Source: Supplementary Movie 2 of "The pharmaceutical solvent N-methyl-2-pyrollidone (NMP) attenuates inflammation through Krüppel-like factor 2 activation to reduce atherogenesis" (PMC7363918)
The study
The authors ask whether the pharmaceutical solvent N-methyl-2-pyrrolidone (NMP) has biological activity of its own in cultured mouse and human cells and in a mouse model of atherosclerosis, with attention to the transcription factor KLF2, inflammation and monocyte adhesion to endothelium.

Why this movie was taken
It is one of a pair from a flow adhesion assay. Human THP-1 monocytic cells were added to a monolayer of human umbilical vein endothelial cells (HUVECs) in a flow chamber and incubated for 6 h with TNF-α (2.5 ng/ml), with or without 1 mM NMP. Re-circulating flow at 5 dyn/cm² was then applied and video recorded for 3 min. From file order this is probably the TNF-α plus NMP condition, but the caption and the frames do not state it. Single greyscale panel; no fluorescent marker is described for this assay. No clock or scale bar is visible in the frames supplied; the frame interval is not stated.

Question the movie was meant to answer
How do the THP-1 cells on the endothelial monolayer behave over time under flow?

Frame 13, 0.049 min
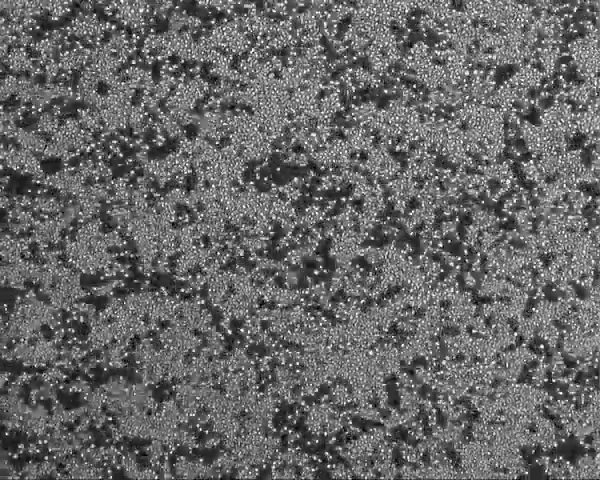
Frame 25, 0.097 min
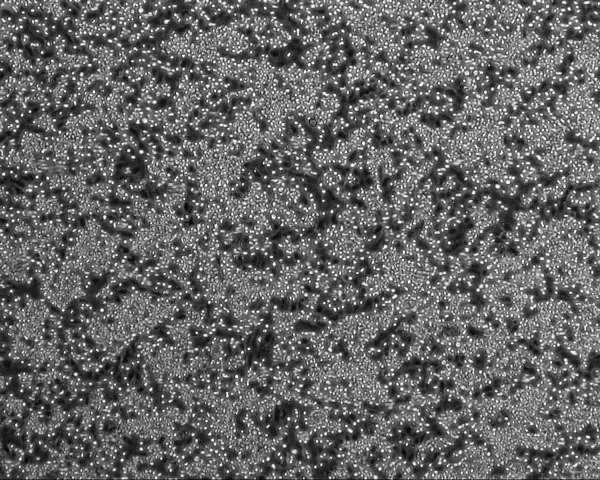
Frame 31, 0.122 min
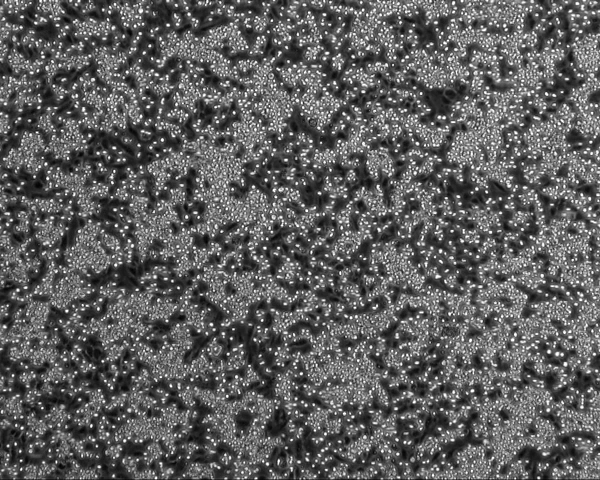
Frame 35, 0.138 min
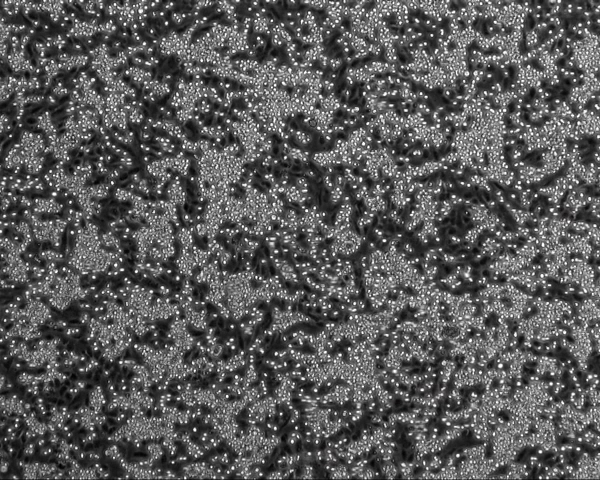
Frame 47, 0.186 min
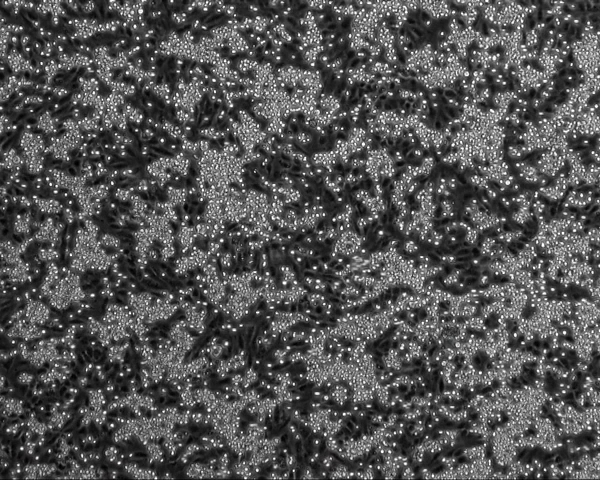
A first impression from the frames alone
Shear-resistant monocytes form sharp-edged islands whose positions are set before loss begins. Dense patches stay in register while neighbouring cells move in the first seconds. They later stand as islands beside nearly bare HUVECs and last to the end. Independent random detachment from uniform endothelium would be expected to thin the layer evenly. Patchy VCAM-1/ICAM-1 display, monocyte-monocyte cohesion, mutual shielding or uneven settling could each give islands. The movie shows the pattern but not its cause.

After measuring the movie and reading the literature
Monocyte islands are already anchored before washout begins
When flow moves over a carpet of monocytes on inflamed endothelium, cells in certain patches stay put while equally crowded neighbours slide about, and those still patches become the islands left after the rest has washed away.

The cause of the islands cannot be tested in these movies; their early origin can.

As flow moves over a carpet of monocytes on inflamed endothelium, the survivors form sharp-edged islands. In the first four seconds, while coverage is still 0.92-0.94, the carpet already behaves as two populations. Cell pattern inside future islands holds from frame to frame (0.65-0.72) while far ground is scrambled (0.02-0.04). Retained sites were stiller than lost ones in 48 of 48 blocks, and 95 of 98 islands were stiller than typical far ground. Against a sharper claim, only 10 of 98 exceeded the far 95th percentile, so the early map ranks places rather than outlining each island. Island interiors in frame 1 match the last frame at cell scale (r=0.41, shift-null maximum 0.013).

Starting density matters: 380 of the 411 densest sites were retained, and frame-1 appearance alone predicts held-out blocks at 0.863. Stillness raises this to 0.936. Random thinning of frame 1, the first reader's refutation test, does not reproduce the clustering, though the largest cluster alone is marginal.

The partner movie repeats the result: 44 of 44 blocks, and 156 of 158 islands at frames 5-9. Its loss overlaps that window, so 'before loss' is clean only in the main movie. Its densest sites mostly washed off (97 of 411 retained), which argues against crowding as the sole cause. Fig 8a shows that the partner is the TNF-alpha plus NMP arm and this movie TNF-alpha alone.

Patchy endothelial adhesiveness is my preferred but unproven cause. The paper's VCAM-1 stain, from a separate experiment, is scattered and sparser with NMP; TNF-treated HUVECs elsewhere show uneven adhesion molecules, with neutrophil adhesion favouring ICAM-1-high cells (PMC9827561). Against it, Fig 7c's VCAM-1-positive fractions do not match island area. Cohesion is a serious rival: survival rises with neighbour number in the NMP arm and early in main, flattening later. Shielding has one late hint, in NMP from frame 301, absent at the earlier frames.

The paper displays the islands in Fig 8a and reports percent attached; the passages read do not analyse their pattern or origin. Supplement pictures could not be opened. Limits: one field per arm, no untreated movie, strong compression in frames 5-21, and frame 1 already moving. I rate it a real, modest new case of known adhesion hotspots.

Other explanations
(a) Monocyte-monocyte cohesion, about 0.3 as main cause. For: chance-corrected survival rises with neighbour number, 0.15 (none) to 0.59 (five or more) from frame 201 in NMP, and 0.32 to 0.62 from frame 71 in main. Against: in main it flattens by frame 141 (0.64 to 0.70); 92 cells with no neighbour then survived at 0.64. Neighbour number may also only mark good ground.
(b) Crowding or jamming, about 0.1 as main cause. For: 380 of 411 densest sites retained in main. Against: only 97 of 411 densest sites retained in NMP, and densest-lost sites were mobile (stillness 0.22 against 0.62 in main, 0.08 against 0.33 in NMP at frames 5-9).
(c) Hydrodynamic shielding, about 0.1 as main cause, possible late contributor. For: islands longer along x (autocorrelation at 10 px 0.35 against 0.25 in y); in NMP from frame 301, cells with neighbours only on the -x side, probably upstream, survived at 0.56 (n=75) against 0.33 (n=85) on the +x side. Against: no such difference at frames 141 and 201, mixed in main; domains are still before loss.
(d) Uneven settling alone, about 0.1: frame-1 appearance predicts at 0.863 (main) and 0.769 (NMP), stillness adds in both.
(e) Gaps in endothelium under islands, about 0.1: ground hidden; only small margins uncovered, inconclusive.
(f) Independent random detachment: rejected in 2 of 2 movies.
(g) Compression or drift artefact: below 0.03. Rivals overlap, so these are not exclusive.

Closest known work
Nearest: PMC9827561 (opened). TNF-treated HUVECs have uneven ICAM-1, VCAM-1 and E-selectin; neutrophil adhesion and crossing concentrate on ICAM-1-high cells; adhesion hotspots also exist without flow. Same: non-random firm adhesion on inflamed endothelium. Differs: sparse neutrophils arriving, not a dense THP-1 carpet being washed off. Left as new: the pattern of a dense layer can be read from stillness before net loss, and the retained area differs between arms.
PMC3281875 (opened): adherent leukocytes alter local drag and tumour cells are captured on their downstream side. Same: neighbours change shear. Differs: cell pairs, capture not retention.
PMC8835708 (opened): leukocyte clusters under human aortic endothelium lie near giant multinucleated endothelial cells. Differs: fixed tissue, below the endothelium.
PMC11351379 (abstract only): patchy endothelial activation and leukocyte recruitment in septic mouse lung.

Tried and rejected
First pair-correlation pass counted endothelial texture as cells; redone with a brightness filter. Survival by neighbour number was corrected for chance matches. My first draft called main-movie survival flat; that holds from frame 141, not from frame 71. Flow direction: peak at zero shift in main; rightward in NMP, at the edge of the search range. Search for bare ground under lost island parts inconclusive. Near match of island area (0.52, 0.09) with Fig 8d VCAM-1/DAPI (about 0.46, 0.08) not used as evidence: different cells and ratio, and Fig 7c disagrees. Per-island test against the 95th percentile of far ground was weak in main (10 of 98). Last literature search refused.

